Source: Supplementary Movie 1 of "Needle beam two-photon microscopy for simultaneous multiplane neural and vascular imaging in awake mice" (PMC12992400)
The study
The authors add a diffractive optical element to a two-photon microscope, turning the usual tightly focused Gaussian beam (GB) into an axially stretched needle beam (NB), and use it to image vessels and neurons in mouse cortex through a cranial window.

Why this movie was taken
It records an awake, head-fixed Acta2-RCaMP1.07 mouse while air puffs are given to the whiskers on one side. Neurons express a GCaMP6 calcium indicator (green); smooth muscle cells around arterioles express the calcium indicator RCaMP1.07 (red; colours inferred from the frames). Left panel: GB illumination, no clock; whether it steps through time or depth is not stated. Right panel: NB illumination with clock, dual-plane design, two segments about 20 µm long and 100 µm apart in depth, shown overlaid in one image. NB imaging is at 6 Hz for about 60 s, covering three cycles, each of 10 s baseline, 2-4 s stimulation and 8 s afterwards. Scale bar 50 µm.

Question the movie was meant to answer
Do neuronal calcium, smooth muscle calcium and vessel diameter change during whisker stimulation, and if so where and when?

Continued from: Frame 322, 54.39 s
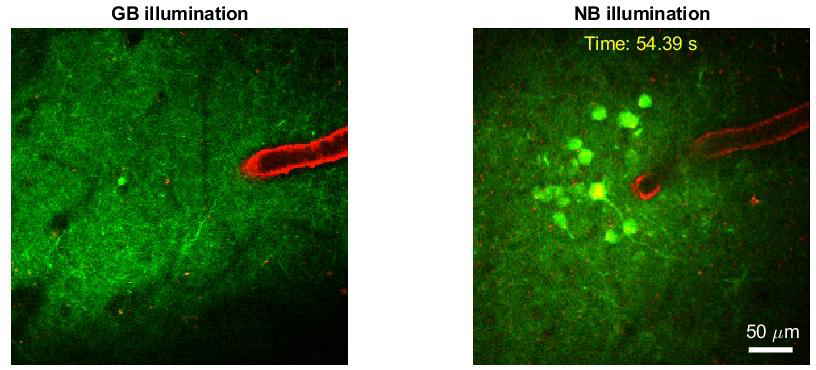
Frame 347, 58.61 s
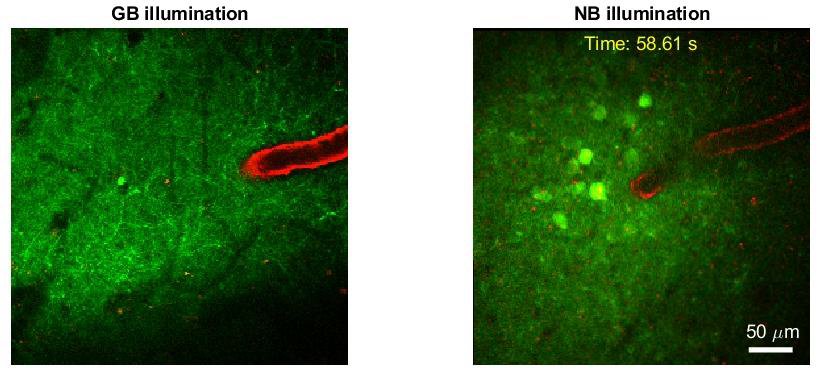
The neurovascular unit passes through a post-puff constriction and returns to spontaneous activity. In the Gaussian view the lumen is narrowest near 56.3 s, at about 11 µm with RCaMP1.07 raised, then reopens to about 18 µm by 58.3 s as RCaMP1.07 dips. This overshoot and recovery follows the course of the first trial, though faster. In the needle-beam view the shallow lumen is narrowest near 55.1 s, just below 12 µm, and then stays at 13–14 µm. RCaMP1.07 in its walls and in the ring is falling again by 58.61 s, to about 20% below rest, with the lumen barely wider. The same drop has opened earlier dilations, so muscle calcium is probably leading once more.

The cell below the ring and the soma beside it fade steadily and are nearly lost by 57.26 s, and the upper soma dims over the same period, probably as spiking tapers and pumps clear calcium. A soma and its process on the far side of the ring flare briefly at 55.07 s. A middle-group soma peaks around 56.6–57.3 s and the farther neighbour flares again near 56.9 s, then the soma beside the ring brightens at 57.94 s with thin dendrites. Such staggered activity is probably spontaneous. Processes near the Gaussian arteriole also brighten then, perhaps from shared input or slight focal drift.

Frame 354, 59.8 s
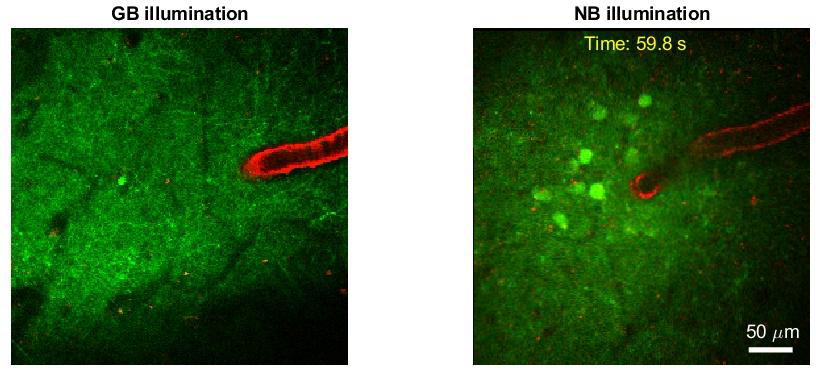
The neurovascular unit ends the recording in spontaneous activity, with neuronal calcium draining and the arteriole still cycling. The soma beside the ring dims from 58.61 s without a strong new flare, and its middle-group neighbour also fades, probably as firing slows and pumps clear calcium. Both stay above background at 59.8 s. In the Gaussian view, the long fine processes are clear until about 58.95 s and then sink into the neuropil. This decline would fit the end of shared input, but thin dark vessels sharpen there by 59.46 s, so a slight focus shift probably contributes.

The shallow needle-beam lumen widens to about 16 µm near 59.3 s, following the calcium drop already under way at 58.61 s, and the ring widens with it. RCaMP1.07 then recovers to about rest by 59.8 s with the vessel still open. The Gaussian lumen instead narrows from about 17.5 to 12 µm with RCaMP1.07 slightly raised, so the two runs are in different phases of vasomotion. In each of the three trials, a fall in muscle calcium came before or with puff-linked dilation, and a rebound of calcium came with the return.

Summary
Cortical neurons and their arteriole form a neurovascular unit. Spiking raises neuronal calcium; from other work, active neurons then release signals that lower smooth muscle calcium, so the arteriole relaxes and blood flow rises. GCaMP6 showed individual neurons firing spontaneously from the first baseline. At each puff (about 10–12, 30–32 and 50–52 s) a partly different subset brightened on top of ongoing activity; one soma, beside the lower-edge cell, answered all three. In the needle-beam view, RCaMP1.07 in the shallow arteriole's walls then fell by roughly 27–38%, lowest near 11.5, 31.6 and 52.0 s. The lumen widened from about 13 to 19 µm, peaking near 12.5, 32.2 and 52.5 s, and the penetrating ring widened by 8–10%. RCaMP1.07 next rose above rest as the vessel narrowed, often past its resting width. The Gaussian view showed the same sequence more slowly in the first two trials, ending in constriction (near 17, 37 and 56 s). Between puffs the arteriole kept dilating and constricting by itself.

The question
The movie answers most of it. Neuronal calcium changes in a sparse subset of somata and dendrites beside the arteriole (11.49, 31.8–32.1 and 51.35–52.36 s), but spontaneous firing obscures which responses are sensory. Smooth muscle calcium falls in both depths, beginning about 0.6 s after puff onset in the first two trials and somewhat later in the third. It bottoms out before the lumen is widest, and recovers while the wall is still wide, so stretching of the wall cannot explain it. Unresponsive somata show no consistent matching dimming in the needle-beam view. In the Gaussian view, fixed specks also dim, so movement inflates the fall there. Diameter rises in the shallow segment and, less, in the ring. Whether imaged neurons lead is less certain: one soma precedes the calcium fall in the first and third trials, but in the second the somata and muscle change almost together. The Gaussian widths do not track the needle-beam ones between puffs, so it is probably a separate run and should not be matched to these neurons. Three trials in one animal limit the conclusion.

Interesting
First, the arteriole dilated without any puff, most clearly near 39.2 and 47.8 s, again with calcium falling first. The 39.2 s event followed a shared neuronal burst by about a second, but the 47.8 s event had none and the burst near 28.7 s produced no dilation. I am confident of the calcium-then-diameter order, which matches the inverse relation reported in other mouse cortex (PMC8294852), but not of a neuronal cause. Intrinsic vasomotion or arousal could drive it. Whisker video, pupil tracking and longer recordings would separate these.

Second, muscle calcium rebounded above rest after each puff and the lumen often narrowed below its resting width. Stretch-activated contraction or adrenergic drive from arousal might cause this. I am fairly confident of the rebound, not its cause; blocking adrenergic receptors would test it.

Third, the ring widened relatively less than the shallow segment. Surrounding tissue may restrain the diving vessel, or its muscle may respond differently. Confidence is low, because the ring is small and probably cut obliquely. In other work pial and penetrating arterioles both dilate to whisker stimulation, with overlapping onsets (PMC8270975). Dye-filled lumens tracked at both depths, with an inert wall marker correcting for movement, would settle it.

